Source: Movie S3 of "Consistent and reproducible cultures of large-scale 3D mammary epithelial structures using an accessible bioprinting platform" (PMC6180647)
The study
The authors use a low-cost, computer-controlled 3D bioprinter with a pulled-glass microneedle to place small groups of human mammary epithelial cells at chosen positions inside already set hydrogels. They follow the cultures for days to weeks, varying cell number, spacing, print shape, cell line and gel. Most of the work uses MCF12A cells.

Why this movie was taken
It extends the method to a second non-tumorigenic human breast epithelial line, MCF10A, printed in rat tail collagen. A companion movie shows MCF10A in Geltrex, a basement-membrane gel. This is a single greyscale transmitted-light view with no fluorescent marker; the black side bars are empty. Cell deposits were printed at a stated spacing of 500 µm. Filming began at day 4 after printing and the caption says 8 days; the printed clock runs from 2018-04-12 14:35 to 2018-04-20 00:30, about 178 h (on average about 25 min per distinct frame). 10x; scale bar 100 µm.

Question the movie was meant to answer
How do printed deposits of MCF10A cells behave over several days in collagen?

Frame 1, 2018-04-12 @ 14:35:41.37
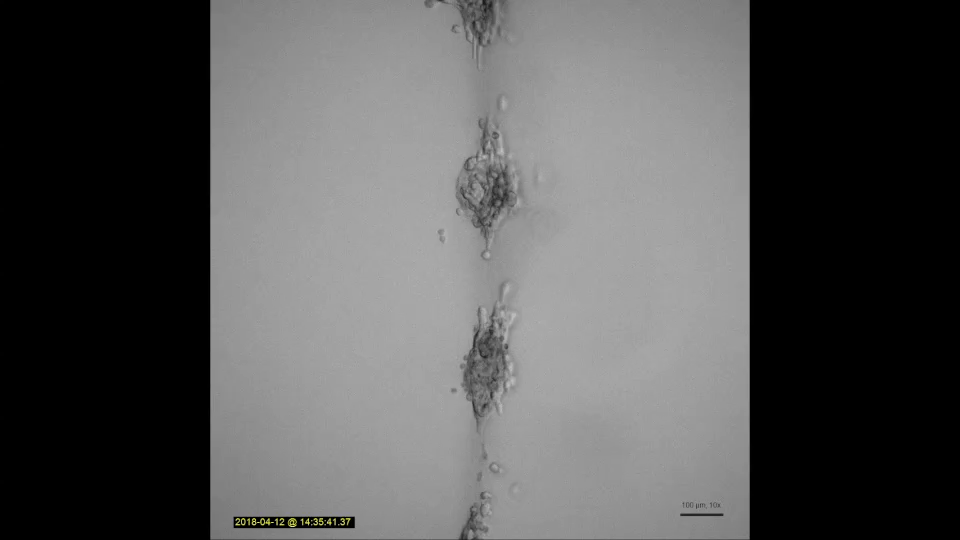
MCF10A cells are non-tumorigenic human breast epithelial cells that stick to one another through E-cadherin junctions and grip collagen I through integrins. In other work, basement-membrane gels steer them into rounded, growth-arrested acini, whereas fibrillar collagen favours elongated, branching, invasive growth, because pulling cells align and stiffen the fibres and then migrate along them. Here, small groups of cells were printed in a row within set collagen, so the experiment asks whether each deposit stays a separate cluster or spreads, and whether neighbours find each other and fuse into one continuous epithelial structure.

Four days after printing, the deposits are still separate but no longer passive. Two whole clusters and parts of two others lie in line, each a compact core roughly 100–150 µm wide, packed with cells that have evidently cohered. Elongated cells and multicellular points extend mostly along the print axis, toward the neighbouring deposits, and only a short cell-poor gap separates facing tips. That bias could reflect collagen strained between contracting clusters, or a softer track left by the needle; a still frame cannot distinguish them. Rounded single cells at the edges and in the gaps are probably stray printed, migrating or dying cells.

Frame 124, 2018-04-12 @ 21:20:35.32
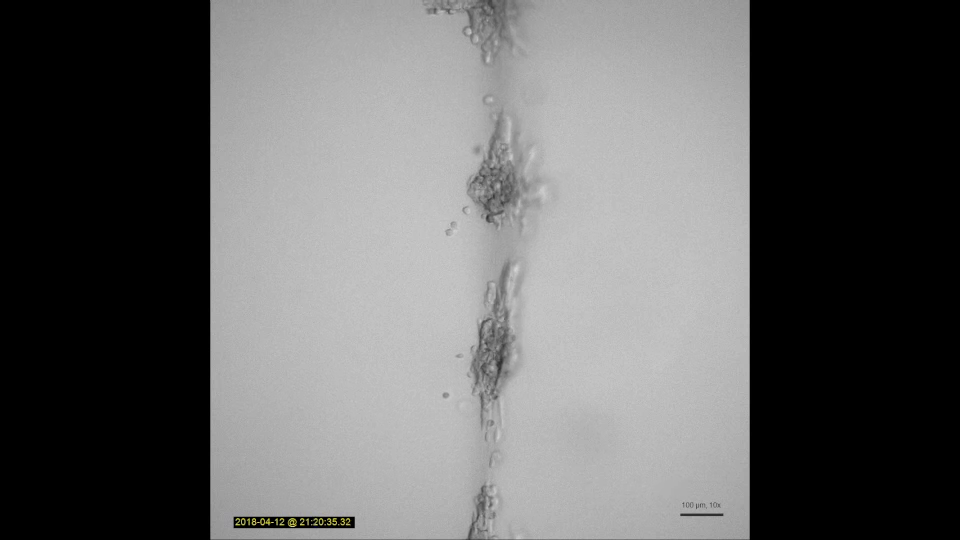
The MCF10A clusters are now exchanging reach, and a cell, along the print axis. The upper complete cluster pushes out a slender process that crosses the gap at roughly 20 µm/h and meets the facing tip of its neighbour about 5.5 h into filming. Its thicker leading body moves on toward the neighbour, the tail behind it thins and parts from the upper core at about 20:40, and an elongated cell is left lying against the neighbour's tip. So a leader cell most probably let go at its rear and joined the neighbour; a retraction would have drawn the tip back the other way. The gap is then empty, so no lasting bridge formed. Another spindle-shaped cell leaves the deposit above, heads toward this cluster and then rounds up, so at least one rounded gap cell is a migrant.

Thicker, probably multicellular points advance more slowly but persist, notably from the lower cluster toward the upper one. Meanwhile the upper core shrinks from about 140 to 110 µm across, probably through actomyosin contraction plus cells moving into protrusions, some out of focus to its side. The straight, axial paths fit a guiding track, whether strained collagen or needle path.

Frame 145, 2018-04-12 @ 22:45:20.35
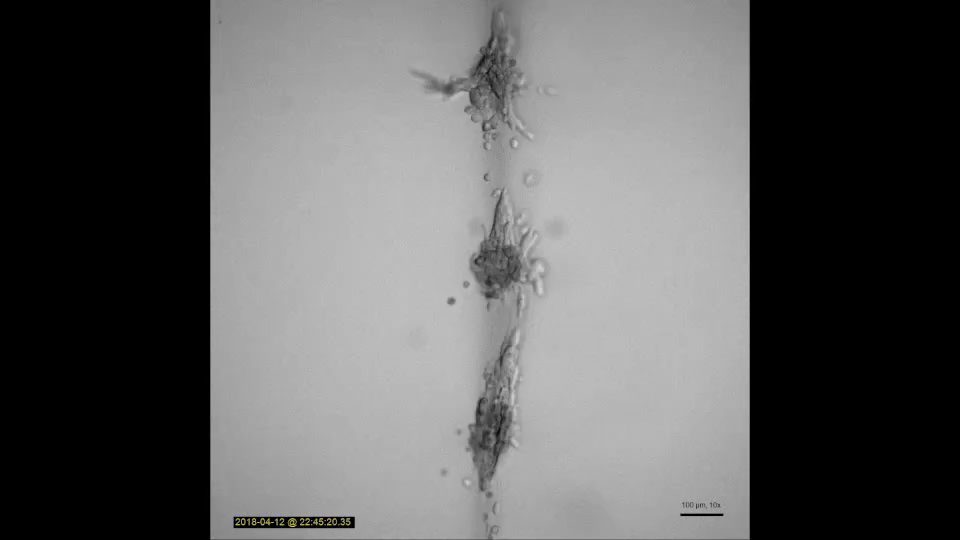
The MCF10A deposits keep their axial, outward-reaching shape over this hour, without any fusion. The field and focus were reset early in the interval, so the deposit above now shows whole. Its long sideways arm was already partly visible and is not new growth.

That arm qualifies my earlier emphasis on axial paths: this deposit also invades across the print line, so the track biases outgrowth without confining it. The refocus also resolves the haze beside the middle cluster as blunt, probably multicellular branches.

Slow invasion continues where tips face each other. The lowest cluster's point advances roughly 20 µm toward a short process from the middle one, leaving only a narrow gap, while the middle cluster's opposite end tapers into a pointed cone that barely advances. Such cones suggest cells held together by junctions while pulling on collagen ahead. Above, a cell beside a slanting branch rounds up and separates, either detaching to migrate, entering division or dying. The cores change little.

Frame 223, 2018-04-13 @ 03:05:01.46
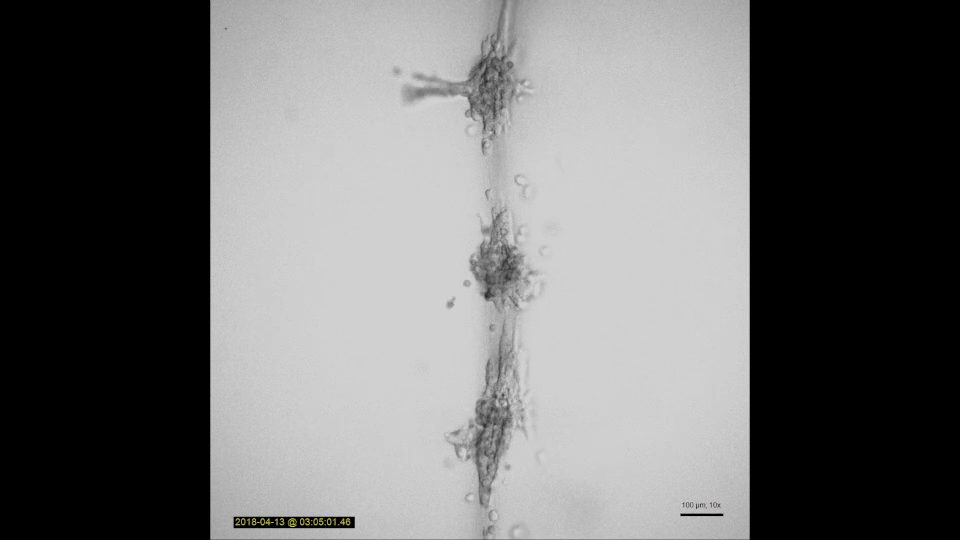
The MCF10A deposits keep remodelling by extending and withdrawing invasive strands, and the lower gap now looks nearly bridged. The lowest cluster's single cone has opened into several parallel strands, and the finest span most or all of the space to the middle cluster. Overlap at different depths could mimic contact, so I would not call this fusion.

Facing tips are not committed to joining. The middle cluster's other cone advances about 25 µm, holds for over an hour, then pulls back roughly 70 µm in 1.5 h and ends blunt. Lost adhesion under actomyosin tension would probably do this. The deposit above also draws in its slanting branch and compacts, widening that gap, yet its sideways arm lengthens and one cell or fragment separates beyond the tip.

The lowest cluster sends out a new side outgrowth, about 60 µm in roughly three hours, so off-axis invasion is not peculiar to one deposit. Beside the middle cluster, a free pair of rounded cells, already a pair the day before, tumbles in the gel and so shows now one body, now two; it does not divide here.

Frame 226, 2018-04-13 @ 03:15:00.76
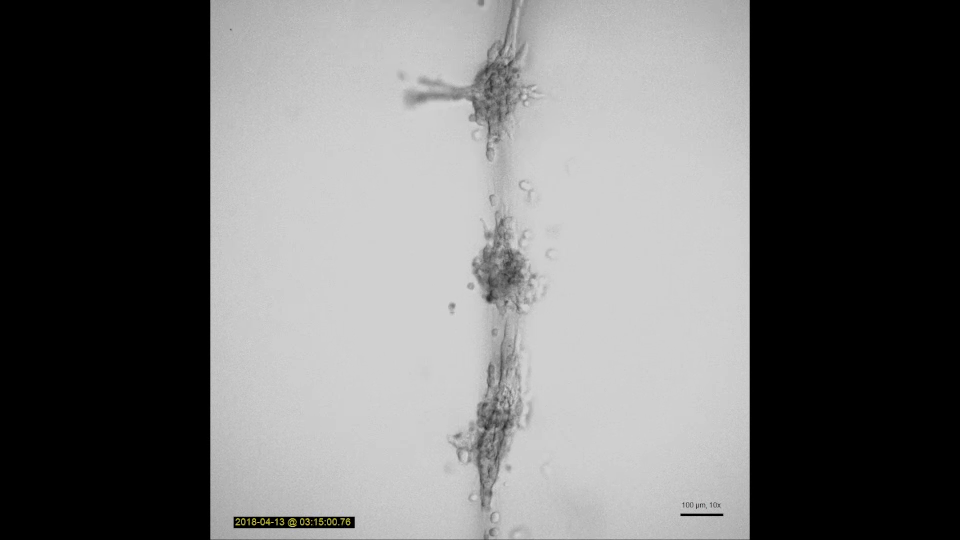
The MCF10A deposits are in much the same state over these ten minutes, which is short for collective invasion: cores keep their size, the long sideways arm holds, and fine strands still nearly bridge the lower gap without demonstrable fusion. The upper gap stays open.

Fast activity is confined to the edges. Opposite its long arm, the upper deposit's small group of side cells now shows splayed, pointed processes reaching roughly 15–20 µm farther out. Actin-driven protrusions gripping collagen could extend this quickly, though a slight focus change may exaggerate the gain. The middle cluster likewise shows a slender process beside its blunted cone, so that tip probably still probes after retracting.

The field shifts, but the upper deposit moves several micrometres more toward the lowest one. Cells pulling on the gel could do this, but so could tilt or repositioning, so I would wait for a sustained trend.

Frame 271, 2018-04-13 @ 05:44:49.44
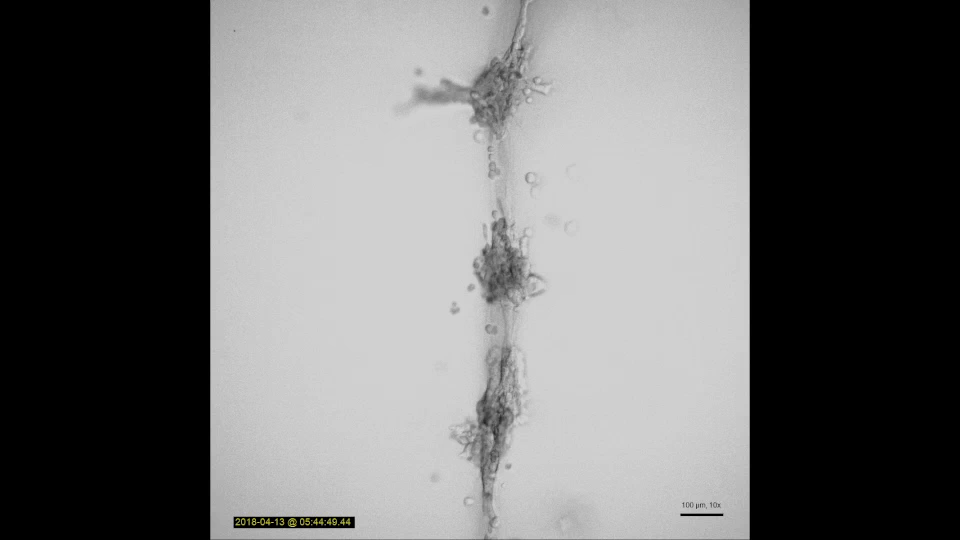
The MCF10A deposits still probe without committing to fusion. In the lower gap, the lowest cluster's foremost front draws back roughly 70 µm from the middle cluster while a neighbouring strand catches up, leaving a broader, blunter multicellular edge. The gap is not clearly reopened, though: one or two hair-thin lines still cross it to the middle cluster, either slender processes lying out of focus or aligned collagen. At its other end this cluster's taper lengthens by about 30 µm, so losing ground on one side doesn't stop invasion on the other.

Single cells move more freely. In the lower gap, a rounded cell appears near the middle cluster and moves beside one already there, so this pair arose by meeting. The older free doublet beside the middle cluster, by contrast, becomes three bodies from about 03:35 with no other cell arriving, so one of its cells probably divided, although fragmentation could look similar. Above, the upper deposit's facing strand breaks into rounded cells as its base draws in, probably through weakened junctions under tension, although cell death remains possible. The middle cluster's tip regrows slightly.

The cores show no clear further convergence, which weakens the idea that they are being pulled together.

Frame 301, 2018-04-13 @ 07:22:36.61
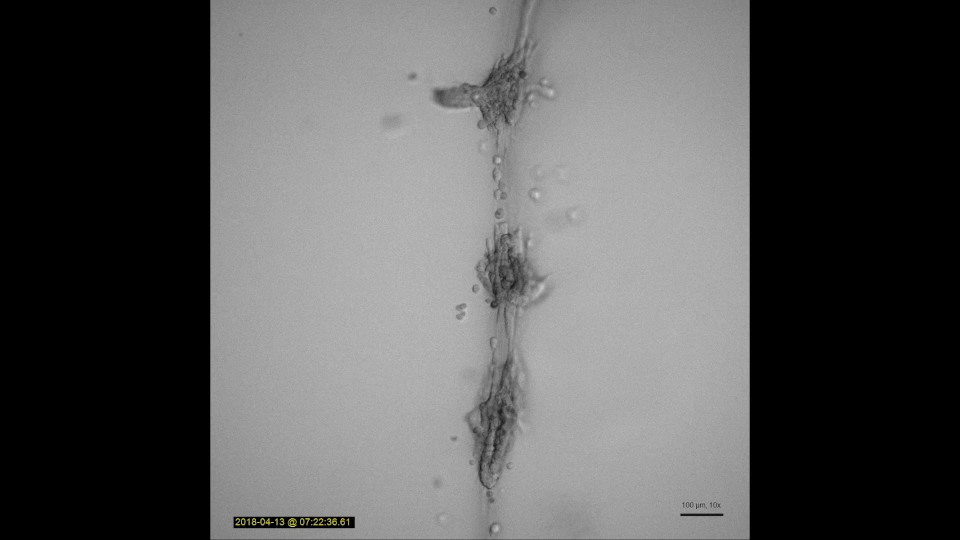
The MCF10A deposits have drawn in several outgrowths, but the change itself was not filmed: the picture stays at 06:02 until it jumps to 07:22, with a refocus at the start of the interval. Up to 06:02 the upper deposit's sideways arm and the lowest cluster's taper are still extended. At 07:22 the arm is a thick, blunt stub, with a body near its former tip left separate in the collagen, and the taper has retracted by about 75 µm into a rounded end, so its recent gain was not durable. Its side outgrowth is shorter too, though defocus contributes. Probably actomyosin tension exceeded adhesion to the collagen and the weakest junctions broke; whether the outgrowths withdrew together or one after another can't be told.

Bridging fares better. A slender strand already spans the gap between the lowest and middle clusters when focus sharpens at about 05:52, and by 07:22 there are several, with a nearby gap cell elongated and trailing a process. In the upper gap, rounded cells are spread along the print axis toward the middle cluster, whose fine tip has pulled back, which favours migration along the track over simple fragmentation. The free group beside the middle cluster now counts four bodies, probably after another division. No cores have merged.

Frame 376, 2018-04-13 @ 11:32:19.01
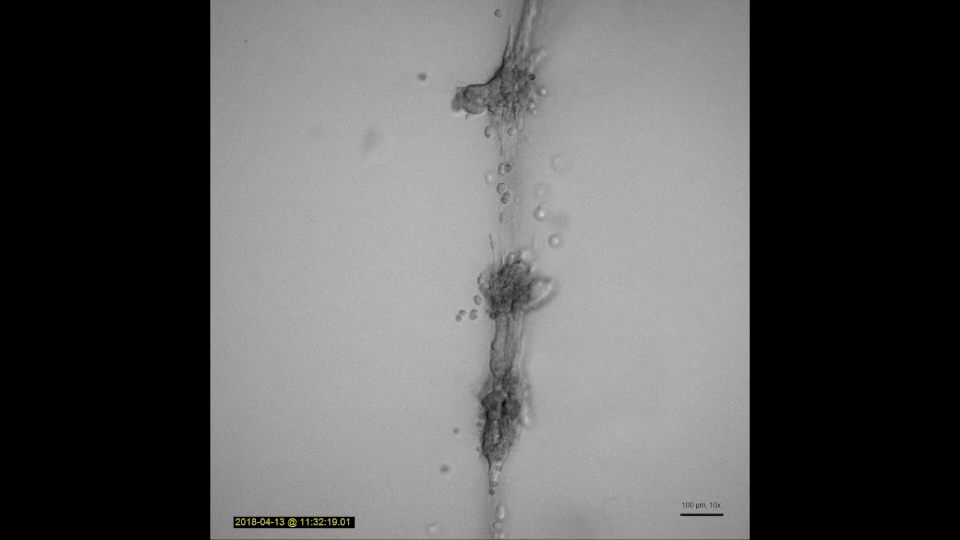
The middle and lowest MCF10A clusters now appear to be joining: the slender strands between them have thickened, especially after about 09:30, into a nearly continuous column roughly 70–75 µm wide. Cells have probably moved in from both cores and stabilized the link with junctions. Unlike earlier near-bridges, this one strengthens over hours, though the cores remain distinct.

The two cores also draw roughly 40–65 µm closer, mostly because the middle one moves toward the lowest, so my earlier doubt about convergence no longer holds for this pair. Both shorten their far ends: the middle cluster withdraws its upper tips to fine processes, and the lowest pulls its rounded end in by about 60 µm, leaving a thin tail. Shared actomyosin tension through the bridge would do this. Several stray rounded cells beyond the pair also shift toward it, hinting that the collagen is dragged along, though others move differently; the free group of four separates into two pairs.

The upper gap consequently widens, with its rounded cells pairing up but not advancing as a bridge, and the upper deposit's sideways arm retracts another 30 µm or so into a lobed stub.

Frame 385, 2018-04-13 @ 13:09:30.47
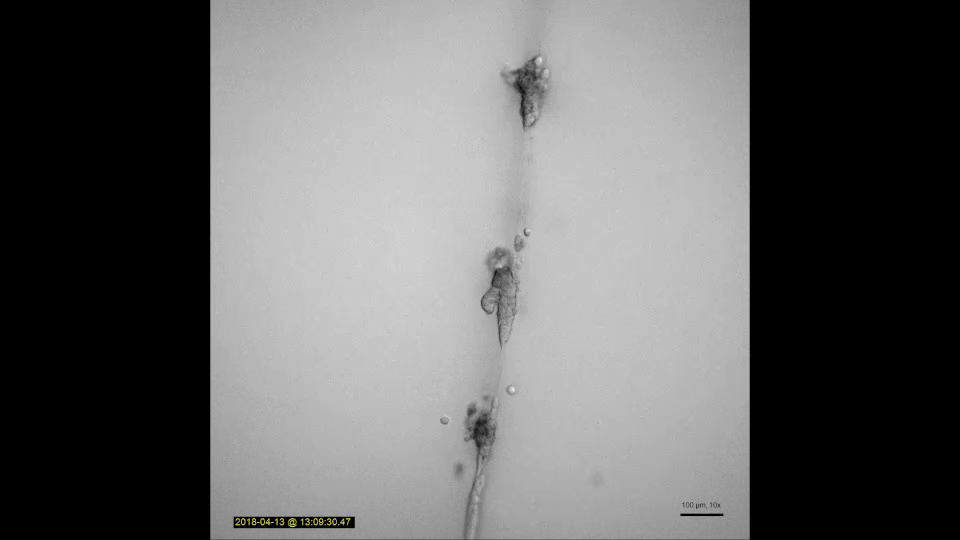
These appear to be different MCF10A deposits, so the bridge between the earlier middle and lowest clusters has probably left view rather than broken. All three cores, their outgrowths and the surrounding stray cells differ after a 77-minute gap, more than remodelling could plausibly explain. The earlier pair's fusion can't be judged from here.

The deposits here are smaller but share the axial habit. The middle one is a cohesive, smooth-edged multicellular cone with a rounded side lobe, the top one points down the print line, and the lowest sends a long strand away along it. A faint straight band links them, supporting a guiding track, though strained collagen and needle path remain indistinguishable.

Over the 20 minutes recorded here, the cone's tip gains roughly 20 µm toward the lowest cluster relative to nearby cells, probably by leader-cell protrusion. The lowest core, loosely edged with rounded, possibly dying cells, doesn't visibly respond.

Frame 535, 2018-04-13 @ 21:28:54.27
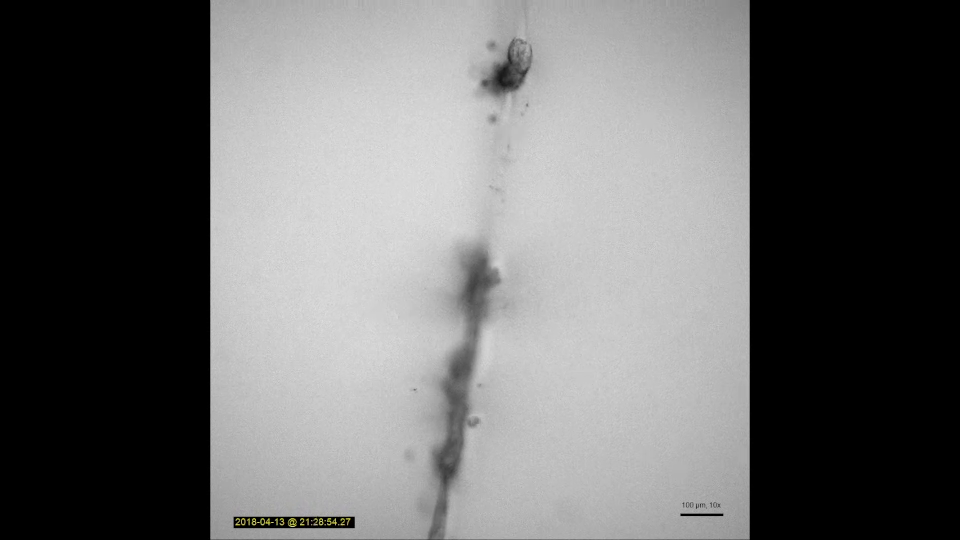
The MCF10A deposits now travel as whole groups along the print line and gather into one nearly continuous, cell-rich cord. The three original cores shrink their span from roughly 800 to 430 µm in 8.3 h, about 45 µm/h. The top cluster first tapers toward its neighbour, then closes in, its cone reaching the gap cells by about 17:20. The middle cone meets the lowest cluster, and by 20:00 the gaps have filled. Defocus prevents me from confirming new junctions.

A fourth deposit enters from above and follows at a nearly constant spacing of about 450–470 µm, with no visible cell bridge. Stray cells beside the lowest cluster shift far less, so field drift cannot explain the train. Probably leader cells and actomyosin tension haul on a strained collagen strand that tows the next deposit; independent migration at matched speed is possible but less likely. This sustained convergence makes matrix-mediated pulling much stronger than my early notes allowed.

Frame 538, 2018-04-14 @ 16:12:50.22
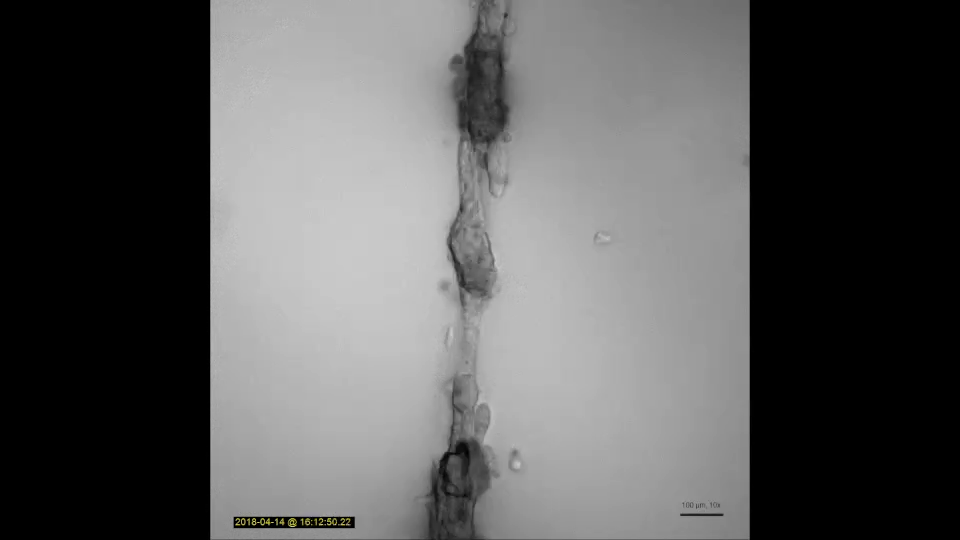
The MCF10A deposits here are partly joined along the print line. The upper and middle cores share a multicellular column roughly 40–50 µm wide, much broader than the earlier single-cell strands, and its smooth outline suggests cells held by E-cadherin junctions. Between the middle and lowest cores the cord is not continuous: a blunt group of cells stands out from the lowest core, and the 180 µm or so beyond it is only a narrow, pale strip, probably a cell-poor track or a thinly occupied link. Nearly 19 h separate these views and the cores can't be matched confidently, so the joining itself isn't followed and this may be another stretch of the print.

The cores sit about 380 and 530 µm apart, around the printed spacing, so joining here doesn't require the strong collapse seen before. Cells have probably migrated into the gap and proliferated; in collagen gels MCF10A cells doubled in about 25 h (PMC3972096). A blunt, multicellular finger about 120 µm long runs alongside the upper link, suggesting that collective outgrowth still follows the guiding track. Short spikes at the lowest core show some sideways probing, while off-line cells remain isolated. Transmitted light cannot show whether the cord is hollow.

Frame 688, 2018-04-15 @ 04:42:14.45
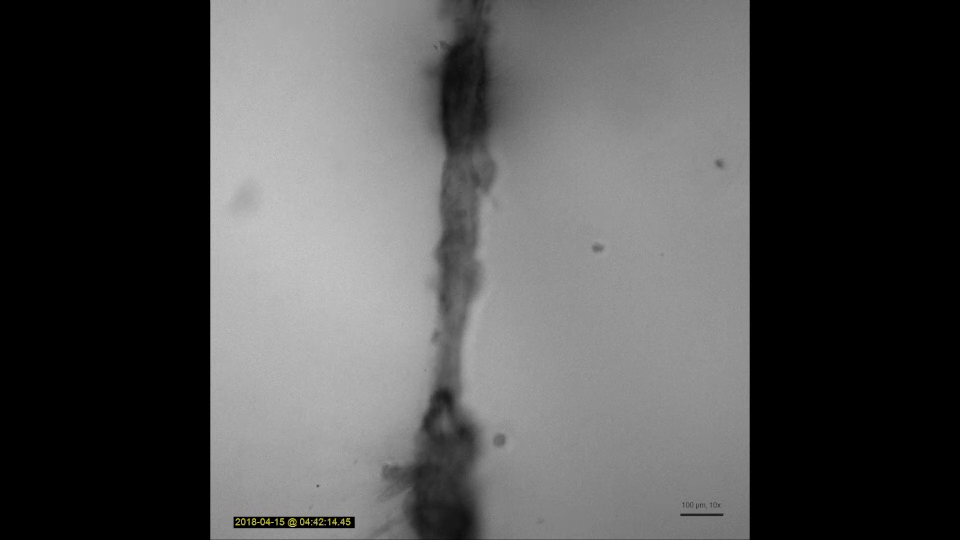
The MCF10A cells now complete the cord by collective invasion. A blunt multicellular front from the lowest cluster advances along the narrow pale link to the middle one, cutting a gap of about 180 µm to 40 µm by 22:30 and closing it by about 00:30.

The middle core then loses its separate outline as its cells spread into a smoother column, roughly 50–90 µm wide. E-cadherin adhesion and shared cortical tension probably even out the shape. The side finger swells, then shortens against the column and may be merging, though focus is fading.

The outer cores draw about 120 µm closer, mostly before and around closure and mainly because the lowest one moves, so tension probably acted through the track first. A stray cell beside the lowest cluster follows partway, suggesting dragged collagen. That cluster also fans out sideways spikes, either invading processes or strained fibres.

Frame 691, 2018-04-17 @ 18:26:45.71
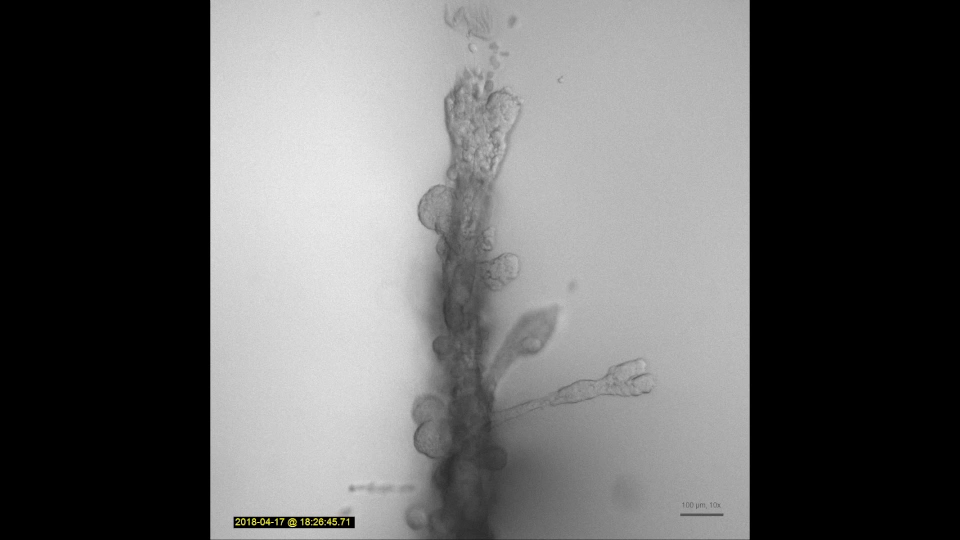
The MCF10A tissue here has become a thick cord that grows outward as well as along the print line. Nearly 62 h separate these views and the landmarks don't match, so this may be another stretch and I can't time or trace how the branches formed.

The cord is about 110–140 µm wide and bears smooth, rounded multicellular buds, many 70–110 µm across, where proliferation and cohesive cortical tension probably outweigh invasion. Two outgrowths go farther: a teardrop-shaped one and a slender-stalked branch reaching roughly 390 µm, whose swollen tip is bilobed. Probably leading cells pulled through the collagen while cells multiplied behind them; the two lobes resemble an early bifurcation. A round, pale profile in the teardrop could be a vacuole, a small lumen or an overlapping bud.

At its visible end the cord flares to about 180 µm, with rounded cells and a streaked patch beyond. This could be a growing front or a broken cord that recoiled; one view can't decide. The printing axis therefore no longer confines growth.

